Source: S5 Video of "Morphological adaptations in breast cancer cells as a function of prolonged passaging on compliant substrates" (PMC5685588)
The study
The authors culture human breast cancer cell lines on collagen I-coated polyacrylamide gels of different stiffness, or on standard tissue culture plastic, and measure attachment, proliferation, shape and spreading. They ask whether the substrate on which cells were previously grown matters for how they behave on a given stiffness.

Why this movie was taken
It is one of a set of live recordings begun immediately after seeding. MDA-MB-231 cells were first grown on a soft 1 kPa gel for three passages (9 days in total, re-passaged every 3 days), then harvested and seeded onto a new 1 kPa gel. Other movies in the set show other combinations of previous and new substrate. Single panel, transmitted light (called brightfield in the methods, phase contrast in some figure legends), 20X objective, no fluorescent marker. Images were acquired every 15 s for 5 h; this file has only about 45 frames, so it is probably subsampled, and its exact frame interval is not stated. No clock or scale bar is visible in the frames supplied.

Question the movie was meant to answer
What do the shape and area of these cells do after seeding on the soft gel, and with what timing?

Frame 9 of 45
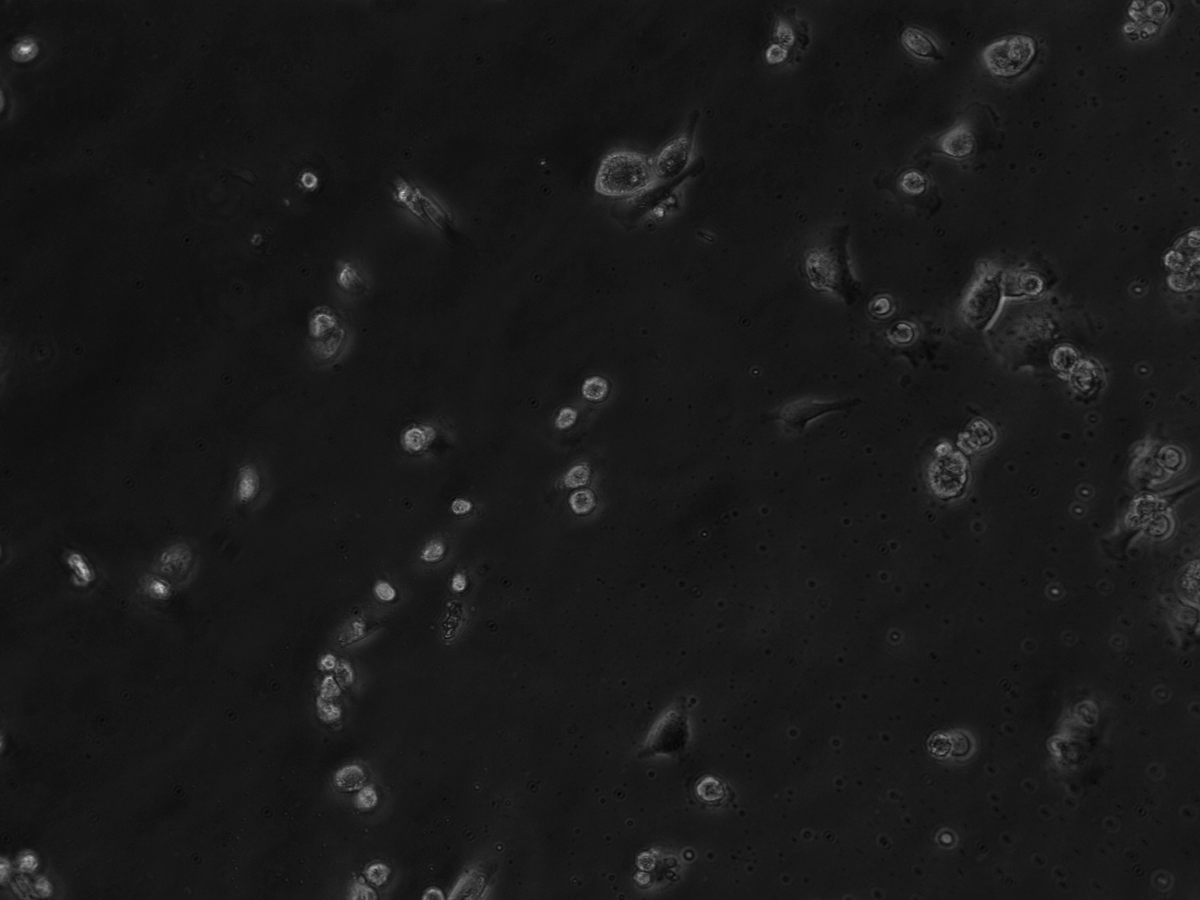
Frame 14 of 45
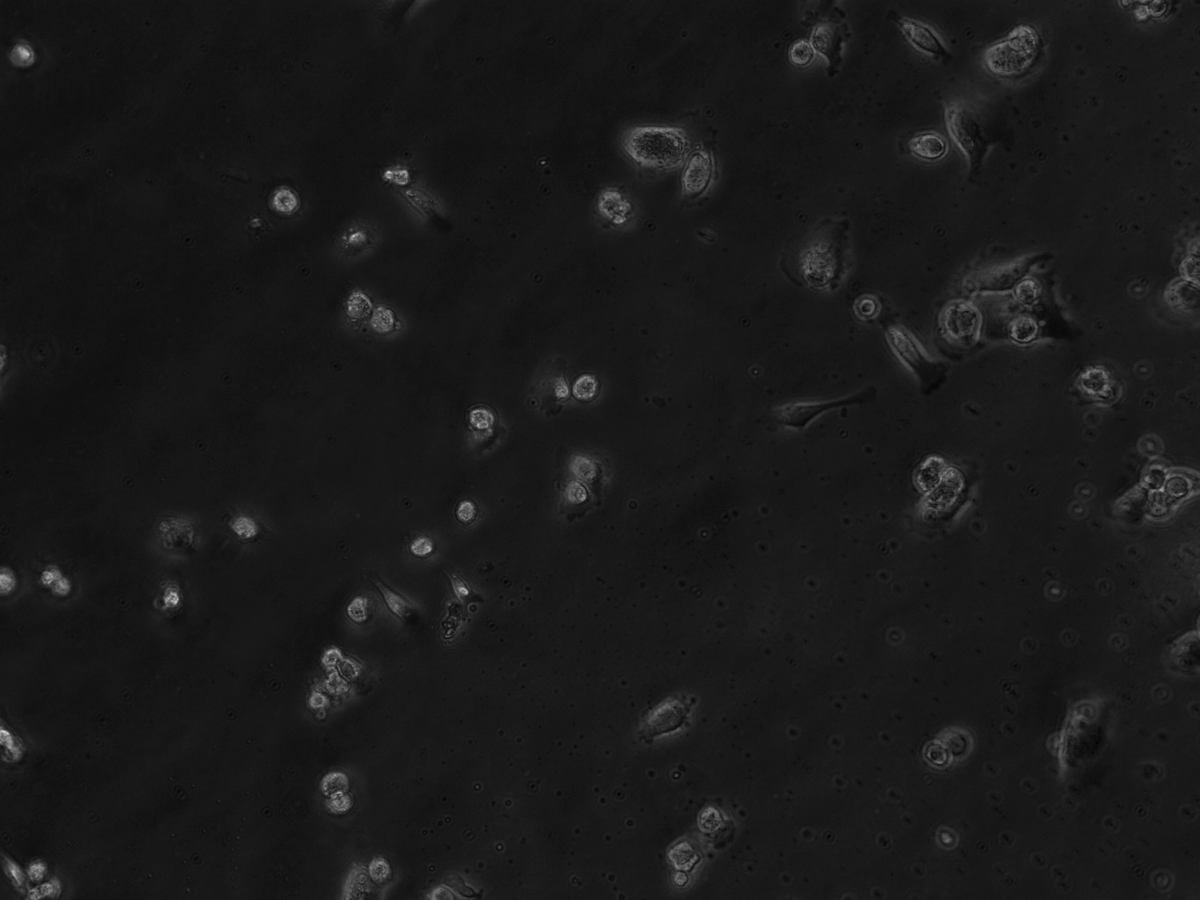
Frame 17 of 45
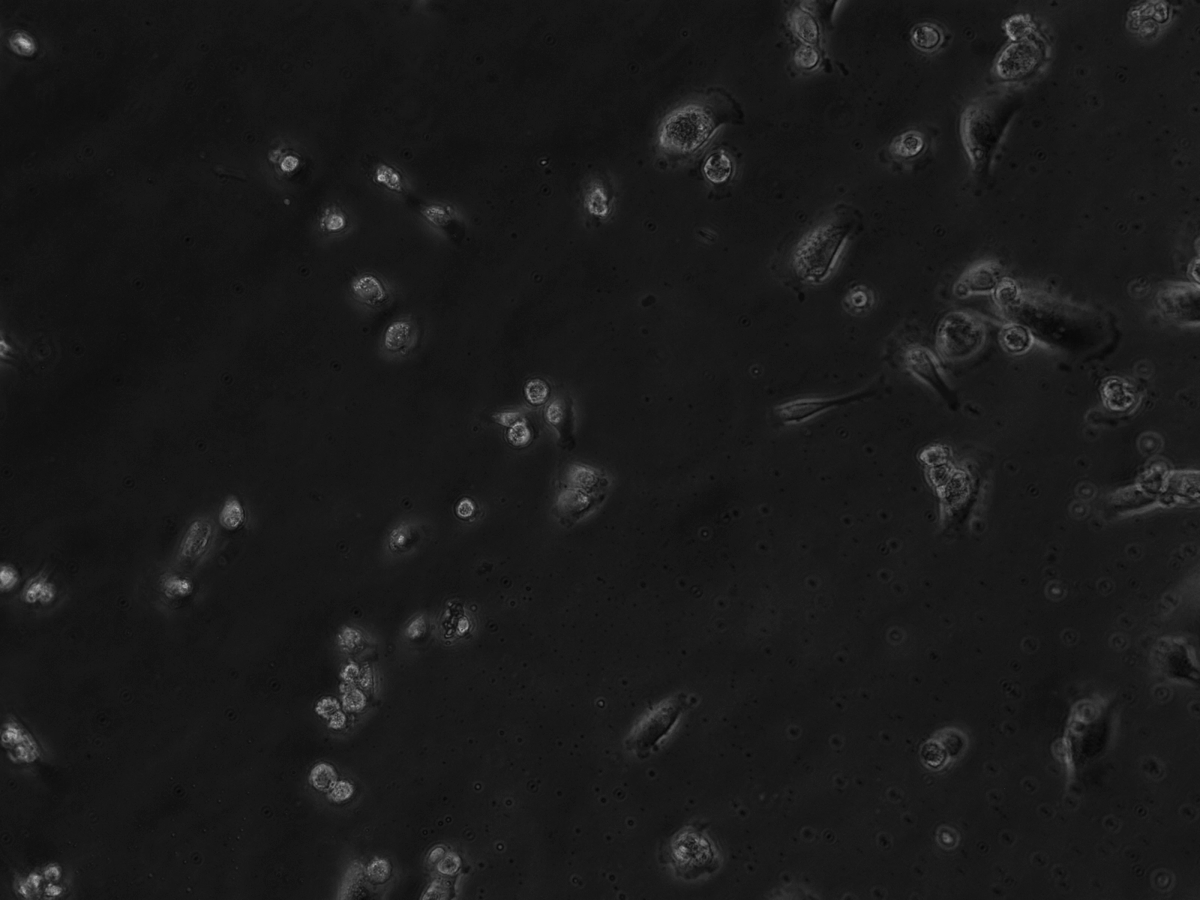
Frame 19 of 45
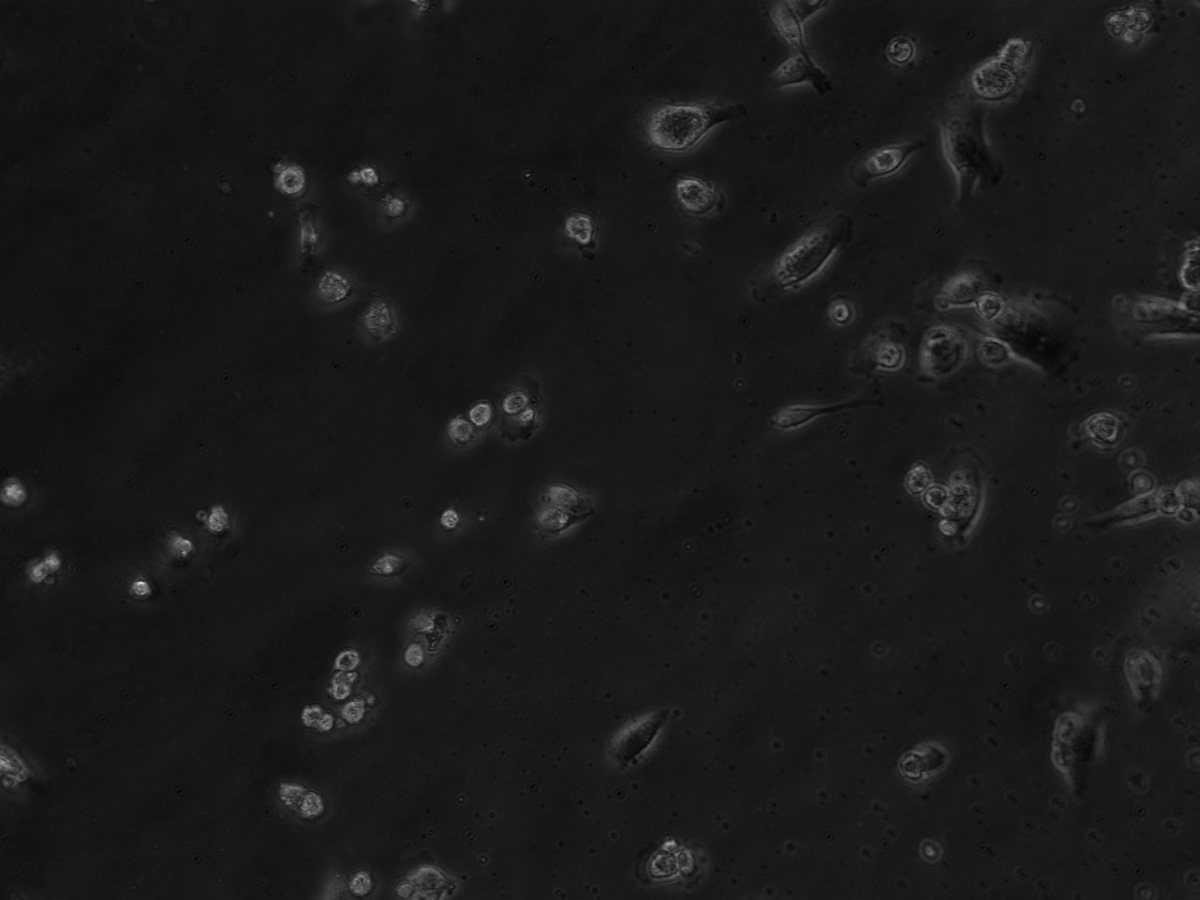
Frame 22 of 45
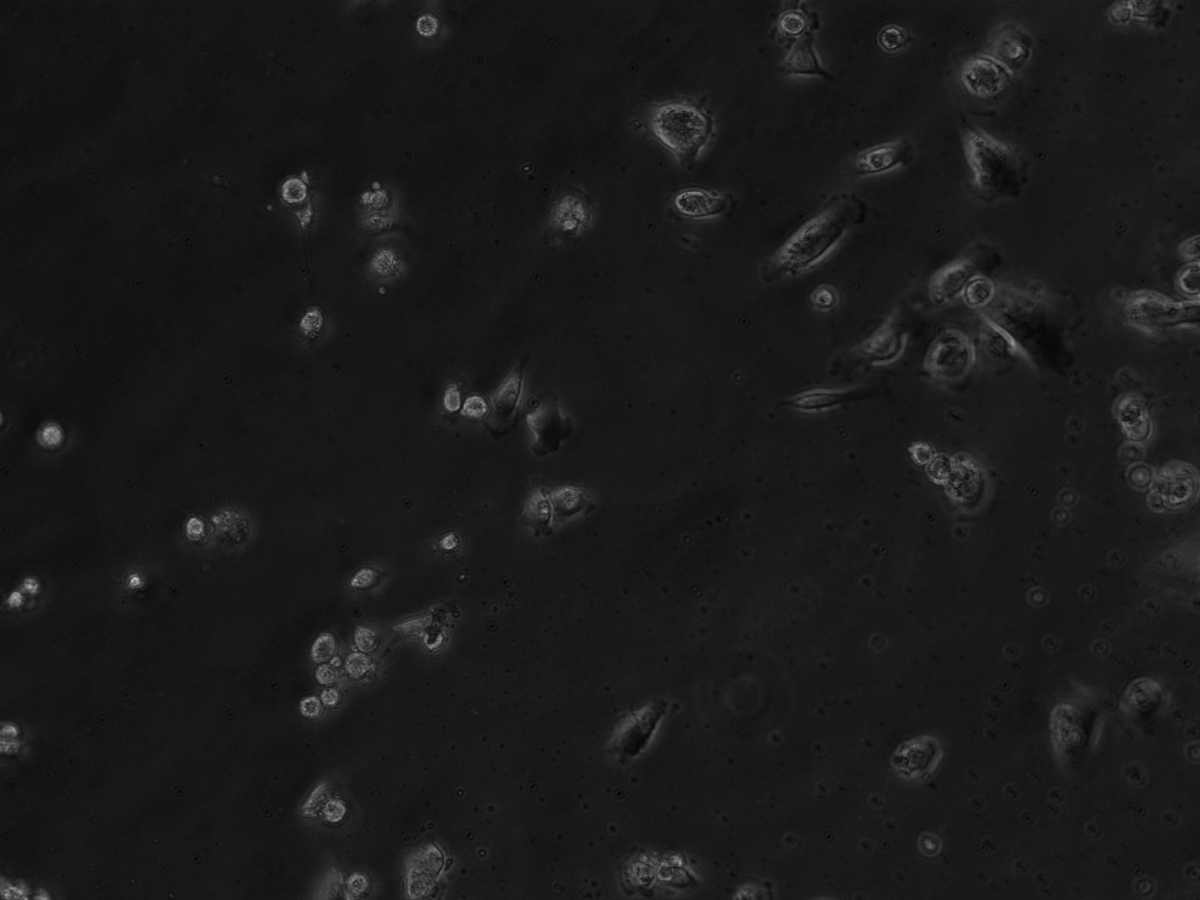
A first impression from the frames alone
An isolated cell polarises repeatedly but hardly moves. Seen: this cell goes from triangle (about frames 6-12) to compact oval (13-14), spindle (16-22), shortened oval (about 23-26), broad triangle (27-33), then a narrower shape and a spindle by frame 45. Its position stays within roughly one cell length of where it began. Known: MDA-MB-231 cells usually migrate once polarised. Inference: shape switching can be intrinsic, since no neighbour touches the cell, and polarity here is not converted into net travel. Each new polarity may be lost before the rear releases, or successive axes may cancel. The cell serves as an internal control against collision or cohesion as the only cause of cycling.

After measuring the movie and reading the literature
Lone cancer cell reshapes while barely travelling
One lone breast cancer cell spreads, rounds up and spreads again while ending less than its own length from where it began, with its tip at a fixed speck for the first half and a slow, fairly straight crawl in the last third; this is one cell, its cause is untested, and two single cells followed on plastic travelled even less.

No cause was tested here: adhesion, actin and force were not imaged, the 15 s frames are not available, and the finding is one cell. None of the four comparison cells I viewed in S1 and S3 repeated its cycle.

The first reader's description is right. The cell can be followed from round in frame 3 to a spindle in frame 45, passing through triangle, oval, spindle, one sudden rounding, broad triangle and spindle. After two stage jumps are removed, its centroid ends 52 px from its frame-6 position and never goes beyond 54 px, against a median length of 73 px.

'Hardly moves' hides two phases. In frames 6-22 the net shift is 16 px. Meanwhile the upper-right tip sits against a dark speck that was there beforehand and stays within about 1 px of one place through frame 24. Between frames 22 and 23 the opposite end lets go, outlined area falls by a third, and the body moves 18 px toward the speck. In frames 32-45 it travels 54 px with a net-to-path ratio of 0.70. Mean squared displacement rises faster than linearly and step directions are weakly positively correlated, so cancelling axes are not supported over the whole track, although the 0.24 ratio in frames 6-22 leaves room for them early. Whether the speck held the cell is untested; specks are common, and this is one contact.

Isolation is mostly fair. No outlined neighbour comes nearer than 19 px after frame 2, and the changes at 23 and 33-37 occur with gaps of at least 98 px. But a neighbour almost touched it in frame 1 and passed close in frames 4-9.

Is low travel special to soft gel? Two of two tracked polarised cells on plastic travelled less, 9-10 px net over 23-25 frames, and two viewed S3 cells stay put by eye. This weighs against a soft-gel reading. On the other side, some automatic tracks elsewhere went farther (S2 92, S3 74, S1 58 px), frame intervals are unstated, and S2 and S4 were not checked cell by cell.

The paper plots mean area and spreading rate; no motility analysis was found. Three of five Fig 8C panels, labelled 103 to 103 kPa, show the same cells as this movie, captioned 1 to 1 kPa (matched by eye). One label appears wrong, so no stiffness conclusion should rest on this file.

Shape cycling without matching travel is known (PMC9395190), as are low motility on soft gels (PMC5458120) and marked shape change in this line (PMC7564475). What remains is one more example.

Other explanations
(1) Soft-gel-specific failure to turn polarity into travel, about 15%. Against: 2 of 2 tracked polarised cells on plastic travelled less than this cell (206,628: net 10, max 13 px over 25 frames; 436,647: net 9, max 17 over 23), and 2 of 2 viewed S3 cells stay by eye (one tracked for 16 frames only, net 4). For: automatic tracks include larger travel elsewhere - S2 net 92 px, S3 74 px, S1 58 px - so low travel is not universal on stiffer substrates; and shape cycling was not seen in the S1/S3 cells. Frame intervals are unstated. (2) Successive axes cancel, about 10%. Against: MSD exponent about 1.3, weakly positive direction correlation, late ratio 0.70. For: in frames 6-22 net/path is only 0.24. (3) Neighbour contact, about 5%: one close pass (frames 4-9, gap at least 19 px) could bear on the frame 9-13 change; later changes at 23 and 33-37 had gaps of 98 px or more. (4) Tracking or stage artefact: excluded for shape and total displacement, since the speck stays within about 1 px through frame 24. (5) Mitosis at frame 23: against - one cell, no daughters, respreads at once.

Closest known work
Nearest opened: PMC9395190 (keyword passages): mesenchymal cells cycle protrusion/retraction at both ends; motile and non-motile fibroblasts have similar oscillations and a front-back phase lag goes with net motion. Same: shape cycling without matching travel. Differs: 3T3 in 3D matrix, about 8 min period, matrix deformation measured. PMC5458120 (opened, keyword passages): motor-clutch model and glioma data, low motility and rounder cells on soft gels. Differs: cell type, population data. PMC7564475 (opened, keyword passages): MDA-MB-231 average 0.51 um/min on collagen and dramatic area changes over 24 h. Same cell line, other substrate. PMC10881163 (abstract opening only): fibroblasts move discontinuously with abrupt tail retractions, like the 22-23 step. PMC5685588 (source; keyword passages and Figs 8, 9): no motility analysis found. What is left as new: only this single example in newly seeded MDA-MB-231 on a gel of uncertain stiffness; no new mechanism.

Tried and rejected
Automatic population tracking was not used as a population test: gating at 35 px and on area favours slow cells, merges clusters and follows static debris (at least two of the 14 S5 tracks printed, net 1-2 px). The segmentation at frame 8 fused two cells and was excluded. Aspect ratio from the halo outline is too blunt to count polarity cycles; shapes were read from images. One further S5 cell was viewed (start 953,729, net 49 px): it begins as a doublet, so it is not a clean second isolated case, though it also changes shape with little travel. Mitosis and cell replacement were rejected by viewing consecutive frames. No micrometre conversion: pixel size is not given. Speck position after about frame 24 is unreadable under the cell. Not run: counts of speck contact for other cells, cycle scoring in S1-S4, pixel correlation of Fig 8 with the movies.

